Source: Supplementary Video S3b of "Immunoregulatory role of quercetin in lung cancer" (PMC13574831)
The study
The authors test what quercetin, a plant flavonoid, does in lung cancer, using two human lung cancer cell lines (A549, adenocarcinoma; H520, squamous cell carcinoma), mouse tumour models and cultured mouse lung slices.

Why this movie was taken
It is one of three repeats (S3a-c) of the control condition for H520 cells in a scratch (wound healing) assay, to be compared with cells given 50 µM quercetin (S4a-c). Cells were seeded in a 24-well plate, grown for 24 h, treated with mitomycin C for 1 h, scratched with a 100 µl pipette tip and washed. There is no quercetin here; the methods give DMSO as the control. The movie is a single grey phase-contrast view with no fluorescent marker: the bare band is the scratch, with the cell layer on both sides. One image every 20 min for 20 h (61 frames). No scale or clock is printed.

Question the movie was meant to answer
How do untreated H520 cells at the scratch edges behave over 20 h, and does the gap area change?

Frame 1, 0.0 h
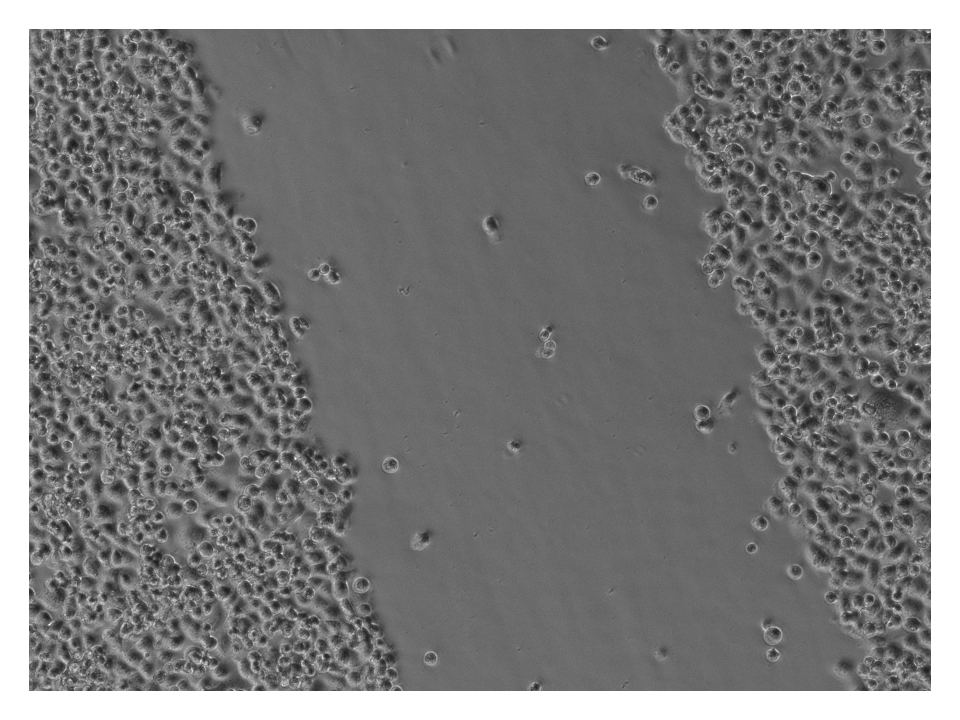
H520 cells, from a human lung squamous carcinoma, have just lost neighbours along a scratched strip, so the cells at both borders now face open plastic. In many epithelial sheets, such a free edge releases contact inhibition: Rac-driven actin pushes out lamellipodia, integrins grip the surface, myosin pulls the cell body forward, and cadherin junctions let leaders draw followers along. Mitomycin C crosslinks DNA and should block most division, so any narrowing of the gap should come mainly from migration and spreading. This control shows how well the cells do that without quercetin.

At the start, the cells have not visibly responded. Both borders are ragged, made of rounded cells and small clumps, with no clear lamellipodia or leader cells reaching into the gap. The layer is crowded but not a smooth, flat sheet: many bright-rimmed round cells sit among or on top of darker attached ones, and small bare patches remain behind the edges. This suggests weak spreading and probably loose cohesion, although some round cells may be dying or detached, and one frame cannot tell which. A few single cells and clusters lie in the gap, probably left by the scratch or resettled after the wash; whether they are attached is unclear.

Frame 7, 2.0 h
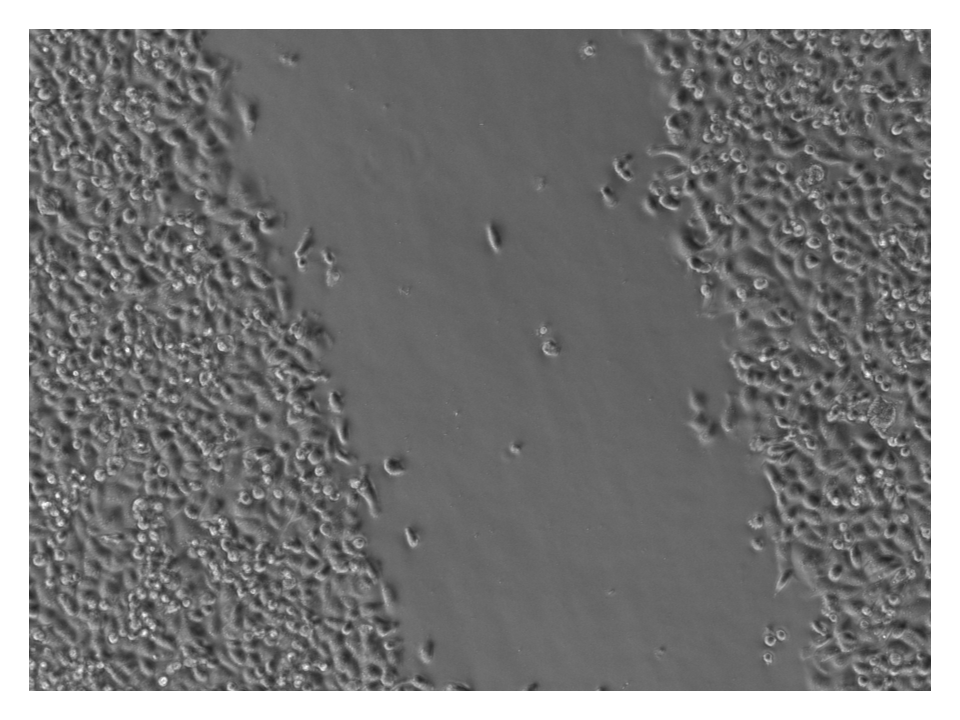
The H520 cells are regaining adhesion and spreading, and both borders have begun an uneven advance that removes about a tenth of the bare area. Edge cells begin to extend within the first 40 min. By 1 h several point into the gap, and by 2 h many are spindle-shaped, some lying along the border. Such rapid reshaping probably reflects renewed integrin grip and actin assembly after the disturbance of scratching and washing, with little need for new gene expression. Rac need not drive it: fibroblasts lacking Rac still spread and form focal adhesions, although they lose lamellipodia and migrate poorly (PMC3817791). So far, the narrowing looks more like edge cells flattening and stretching than sustained migration of the sheet.

Behind the edges, the layer becomes flatter and more continuous and small gaps fill in, so the weak spreading suggested at 0 h was at least partly temporary. Bright round cells still sit on top, perhaps loosely attached or dying; a focus change makes their numbers hard to compare. Several isolated cells in the gap elongate in place, showing that they are attached and alive, while others stay round.

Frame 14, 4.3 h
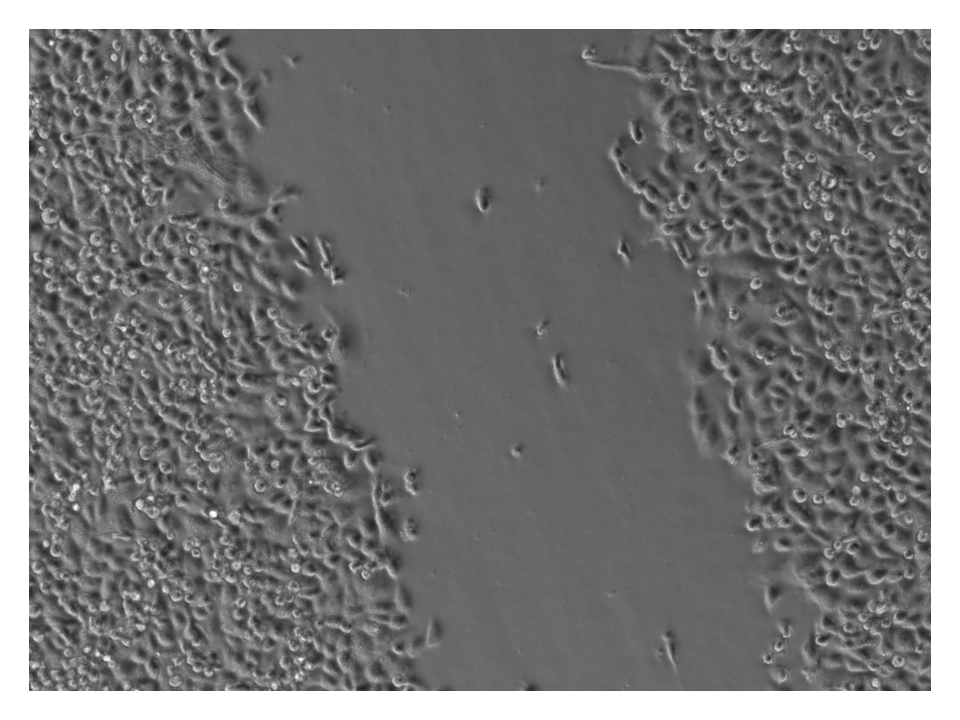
The H520 cells are moving from spreading into true migration, but each cell behaves largely on its own and the gap narrows only modestly. Single cells in the gap show the motility best: one crawls more than its own length along the gap, and another leaves a small cluster near the border. A cell that was round at 2 h is now spindle-shaped, so it was alive and attached. These cells mostly travel along the gap, not across it, so a guiding chemical gradient seems unlikely.

Both borders gain ground unevenly. Part of the gain on one side comes from nearby islands joining the edge. A straight rod projecting from that edge is probably a loose fibre rather than a cell process, because it appears at full length and swings stiffly without growing. On the other, cells several rows back stretch toward the space, perhaps pulled through junctions or crawling actively as crowding eases. Edge cells still shift between pointing outward and lying along the border, with no broad, lasting lamellipodial front, suggesting loose coordination and probably unstable Rac-driven polarity.

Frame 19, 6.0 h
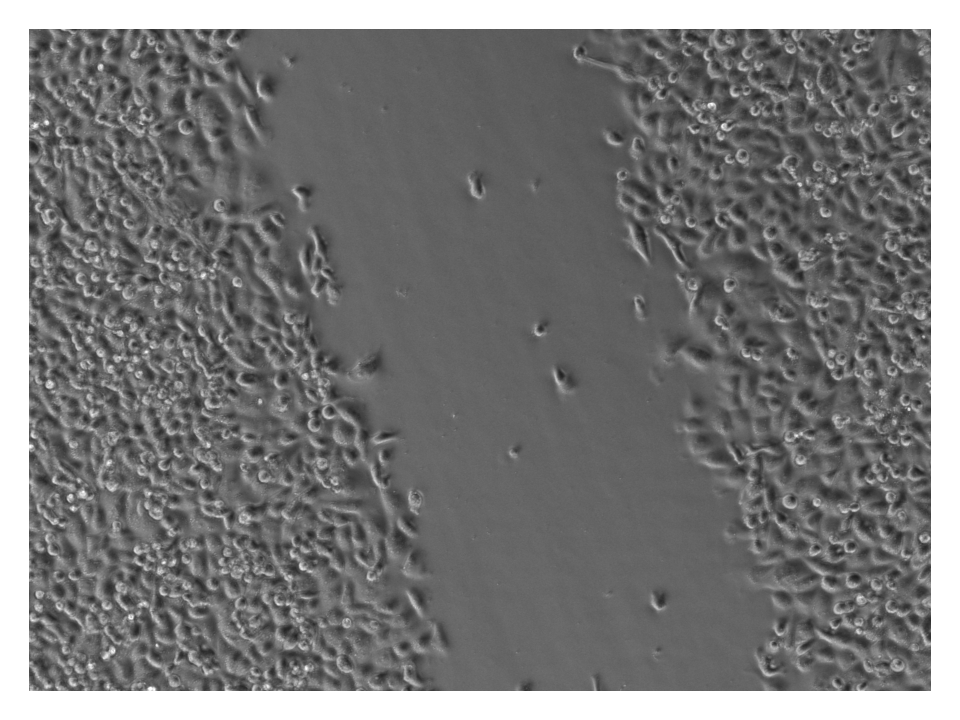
The H520 cells keep gaining ground slowly, and a few edge cells now polarise toward the gap, so my last note's lack of broad protrusions needs softening. On each border, about midway along, a cell emerges from the edge after about 5 h and by 6 h spreads a wide, thin front into open space. This fits local Rac- and Arp2/3-driven lamellipodia. Neighbours do not follow as a sheet, so these are at best isolated leaders. Elsewhere, edge cells fill the spaces behind outlying cells, smoothing parts of the border.

The lone cells seem to alternate between stretching and shortening. Two crawl along the gap and are more compact by 6 h, while others shorten with little travel, probably because the rear retracts or grip is lost. Rounding before division is less likely under mitomycin C, and no daughters appear. Motility is therefore intact, but persistence and coordination look limited.

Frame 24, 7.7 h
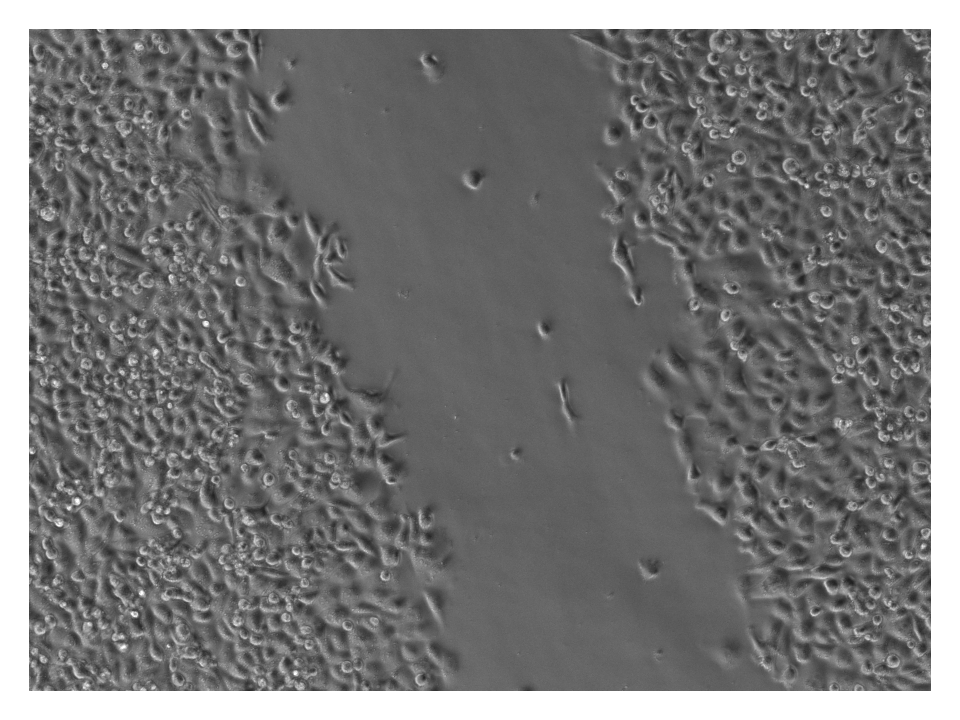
The H520 cells keep narrowing the gap slowly, but the two leaders seen at 6 h have diverged, which suggests unstable polarity. On the left border, the leader loses its broad front by about 6.7 h and becomes narrow, with a thin process, and the nearby edge begins to catch up. Local Rac activity probably falls there, or adhesion fails to mature. On the right, the leader region moves outward, mostly after 7 h, and several cells now lie close behind. "Isolated" no longer fits that leader, though junctional pulling and independent crawling would look alike here.

Elsewhere, a spindle-cell cluster on the left border fans out, some cells turning from lying along the edge to pointing into the gap, while the cells behind close up to it. On the right, another spindle cell separates from the edge and stretches along the gap, consistent with loose cohesion. Lone cells still stretch and shorten with modest travel. One long enough to look polarised barely moves, so elongation alone does not mean migration.

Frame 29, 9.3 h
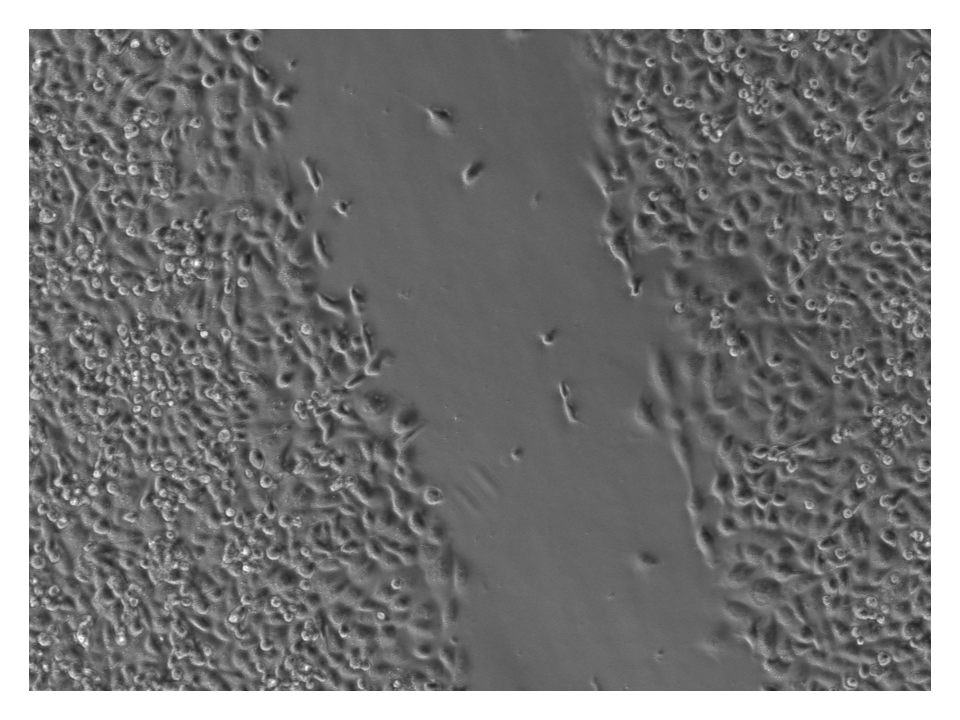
The H520 cells keep narrowing the gap modestly, but much of their movement runs along the borders rather than across. On the left, the fanned-out spindle cluster breaks up from about 8.3 h: its cells separate and string out along the edge, so their inward pointing was brief. Below it, neighbours draw level with the former leader, while an adjacent cell broadens and moves outward with thin processes. Leadership thus seems to pass between cells, probably as Rac activity and adhesion shift locally.

On the right, the leader region gains little; cells below it stretch into a chain along the edge, either joined by junctions or crawling in contact. The detached "spindle cell" of my last note was probably two cells end to end, as two bodies separate by 8.3 h and nearly touch again by 9.3 h.

One lone cell crawls steadily down the gap for more than its own length, trailing a thin process. Persistence is therefore possible, softening my earlier view; outward coordination looks the likelier limit.

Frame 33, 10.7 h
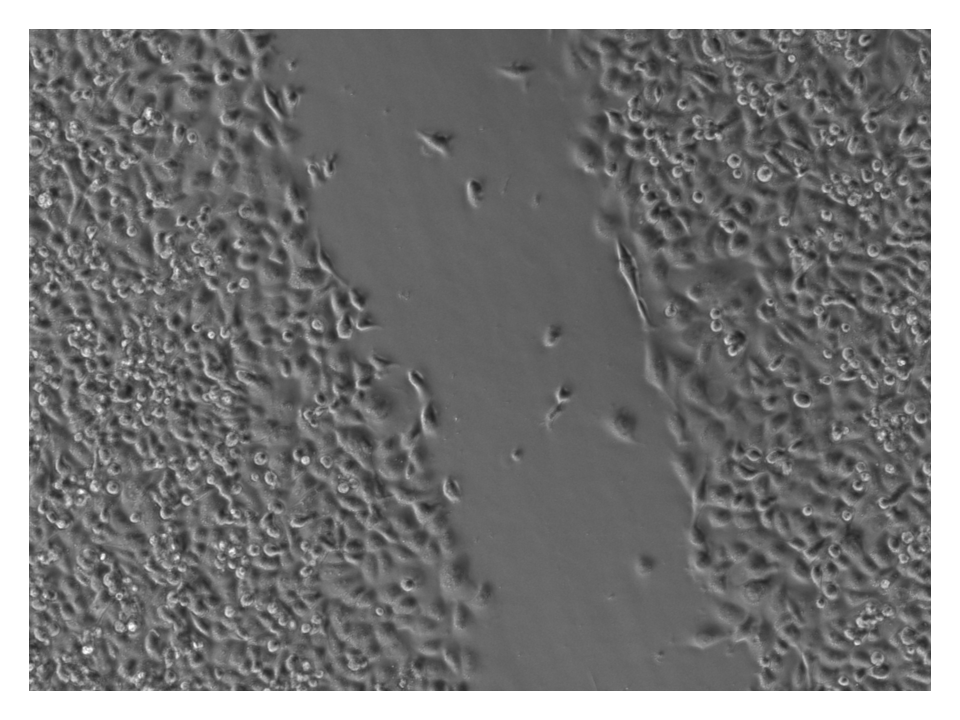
The H520 cells keep narrowing the gap at an unchanged pace, about 4% of the starting area per hour, even though some outward steps separate a cell from its neighbours. On the right border, the outermost cell of the leader region stretches away after 9.3 h, is clear of its neighbours by about 10.0 to 10.3 h, and by 10.7 h sits broad in open space. Its followers stay in the chain along the edge, so my 7.7 h view of a supported leader held only briefly. Its traction probably exceeded what weak cadherin junctions could bear, although active junction release would look the same.

On the left, a cell from the broken-up cluster crawls outward around a large, flat edge cell and by 10.7 h lies end to end with another cell along that cell's outer rim. This adds some ground, but the crawling cell turns parallel to the border. Lower down, single cells on both borders reach inward, one with a long process.

The lone cell that crawled steadily travels less now and becomes multipolar, probably because competing protrusions weaken its single front.

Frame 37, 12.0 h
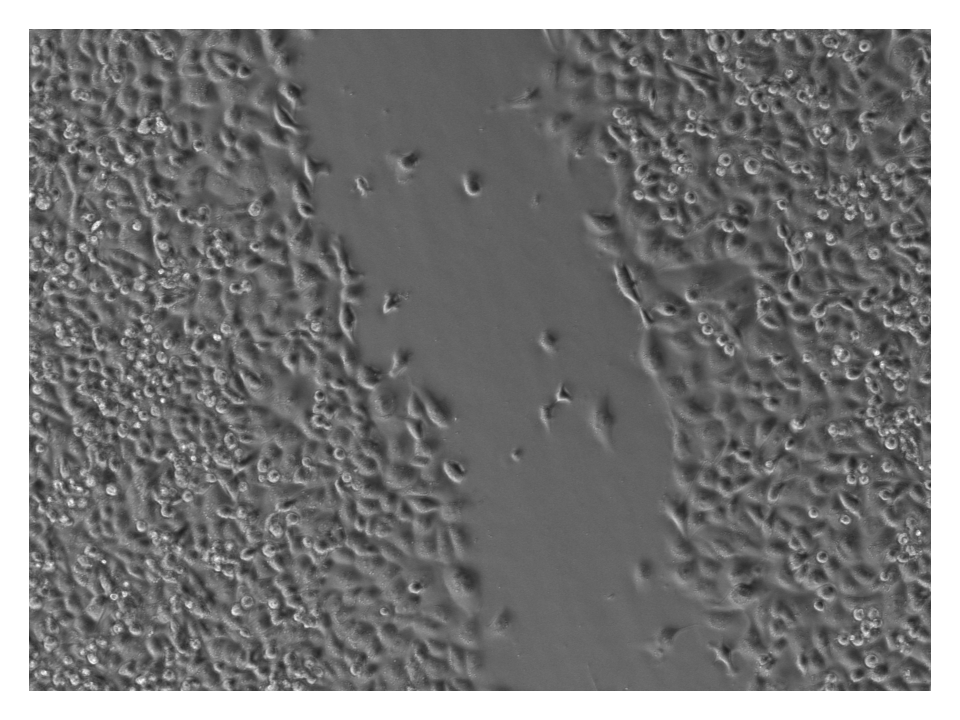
The H520 cells narrow the gap by two routes here: single cells leave the edge, and on the right many neighbours advance together. Two cells escape the left border. One of an outlying pair separates by about 11.0 h, elongates, then becomes compact. Lower down, a cell that points outward at 11.3 h is free by 11.7 h, while the cells it leaves realign along the edge. On the lower right, the cell with the long process moves its body off the edge and crawls outward, but a thin rear tether still joins it to the sheet at 12 h, probably a rear that has not yet released. Repeated escapes support weak cohesion, although active junction release remains possible.

The right border gains ground above and below the spindle cells, and part of it becomes smoother as cells fill in behind the chain. My view of poor outward coordination therefore needs softening, though crowding or parallel crawling could produce this without junctional pulling.

The cell freed at about 10 h moves slightly farther out but by 12 h lies lengthwise along the gap, probably having repolarised.

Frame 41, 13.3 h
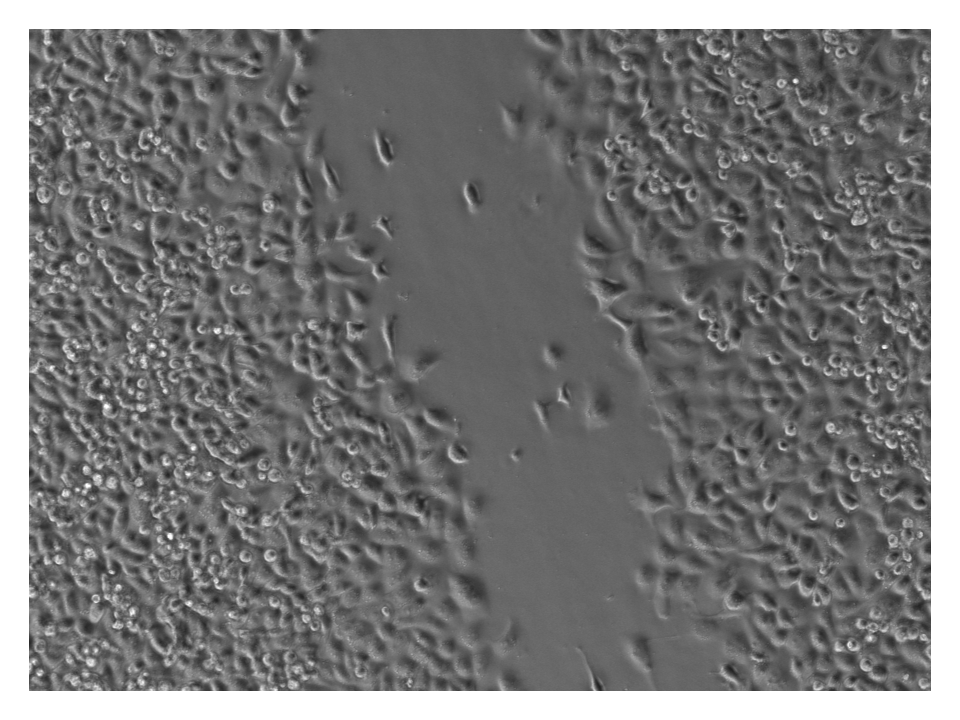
The H520 cells now narrow the gap faster than before, about 6% of the starting area per hour, as the borders catch up with cells that had escaped. On the left, cells strung along the edge turn outward, mainly by 12.7 h, and at that moment their tips touch the lower freed cell, which has drifted back slightly and stays beside them at 13.3 h. Separation is therefore often temporary, and my emphasis on weak cohesion needs softening, although contact does not show that cadherin junctions have re-formed. The other freed cell stays free and crawls down and slightly outward, elongated at 12.7 to 13.0 h and star-shaped again by 13.3 h. Below them, a cell skirts the large flat edge cell and spreads a broad front, probably a Rac-driven lamellipodium.

On the right, the spindle cells also turn from lying along the edge to pointing inward, and neighbours advance with them. Lower down, the border reaches an outlying cell, while the cell with the long process moves farther out, still tethered.

Escape continues: another cell leaves the upper left border. Lone cells near the centre of the gap barely travel, so motility remains uneven.

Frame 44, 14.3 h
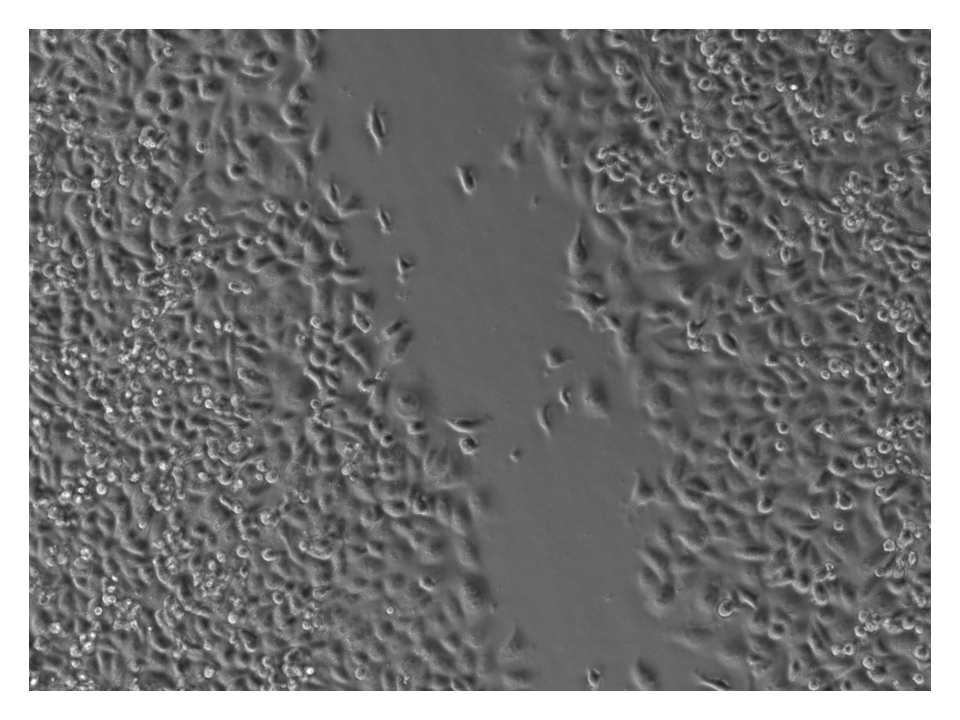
The H520 cells narrow the gap mainly from the right border here, where neighbours advance together. Along the middle of that border, spindle cells and the smoother stretch below them move outward, bringing the edge close to a broad lone cell that barely travels. Cells behind the edge keep up and no space opens, so the movement is shared, by junctional pulling or parallel crawling.

The left border is less orderly. The freed cell that had come back to the edge cells points outward again by 13.7 h, trails a thin rear thread at 14.0 h and is free once more by 14.3 h. Its contact lasted little more than an hour, so any junction it formed was weak or quickly released. The other freed cell lengthens along the gap by 13.7 h and shortens again without rejoining. The broad-fronted cell loses its outward reach, while a cell lower down extends across the gap by 14.0 h. Leadership still passes between cells, probably as Rac activity shifts.

At the lower right, the tethered cell loses its long thread by 13.7 h and becomes compact with little travel. Two upper lone cells crawl up the gap, adding no closure.

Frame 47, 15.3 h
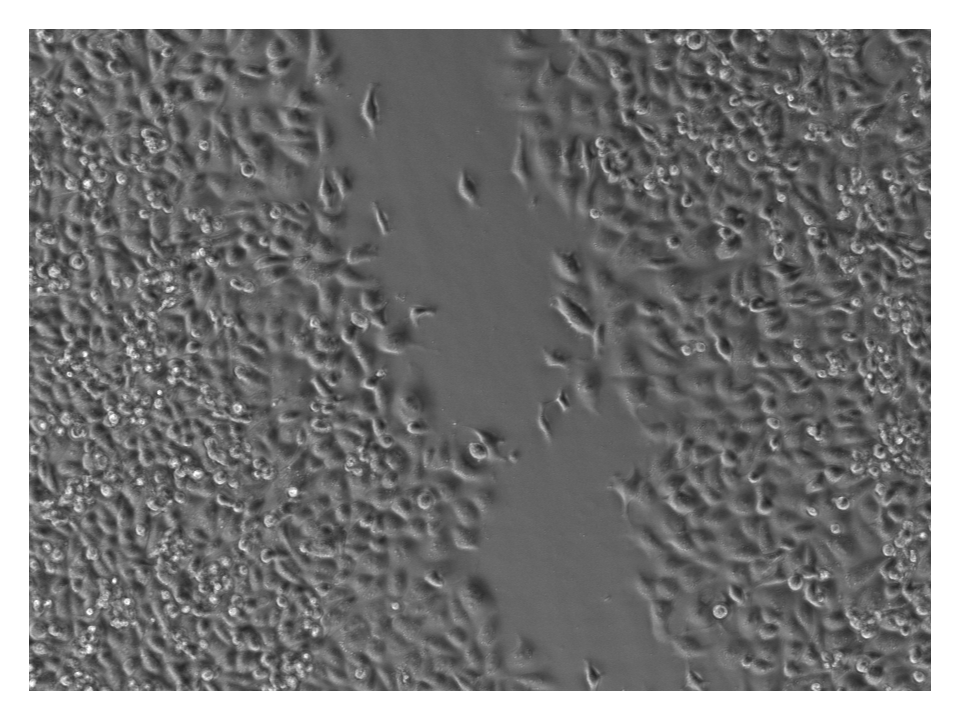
The H520 cells continue to close the gap, losing about 5% of the starting area this hour, and the right border begins to absorb cells lying ahead of it. Its smooth middle stretch moves outward until, by 15.3 h, it reaches the broad lone cell, which has hardly travelled: the sheet came to it. Whether cadherin junctions form there is not visible. Just above, the spindle cells also gain ground, yet a ragged group with several thin processes at 14.3 h becomes a long profile lying obliquely along the edge by 14.7 h. Advance therefore does not require every edge cell to point outward; crowding or traction from neighbours may carry some forward.

On the left, the twice-freed cell crawls down the gap, while an edge cell near its path spreads outward with a thin process. Lower down, the cell that extended across the gap shortens by 15.0 h, probably by retracting its rear, and wraps beside a bright round neighbour. It then sends a process toward a tiny body that has stayed on the same spot since the start, so probably a dead cell or fragment. One upper lone cell still crawls up the gap; the other barely travels, so its earlier run was brief.

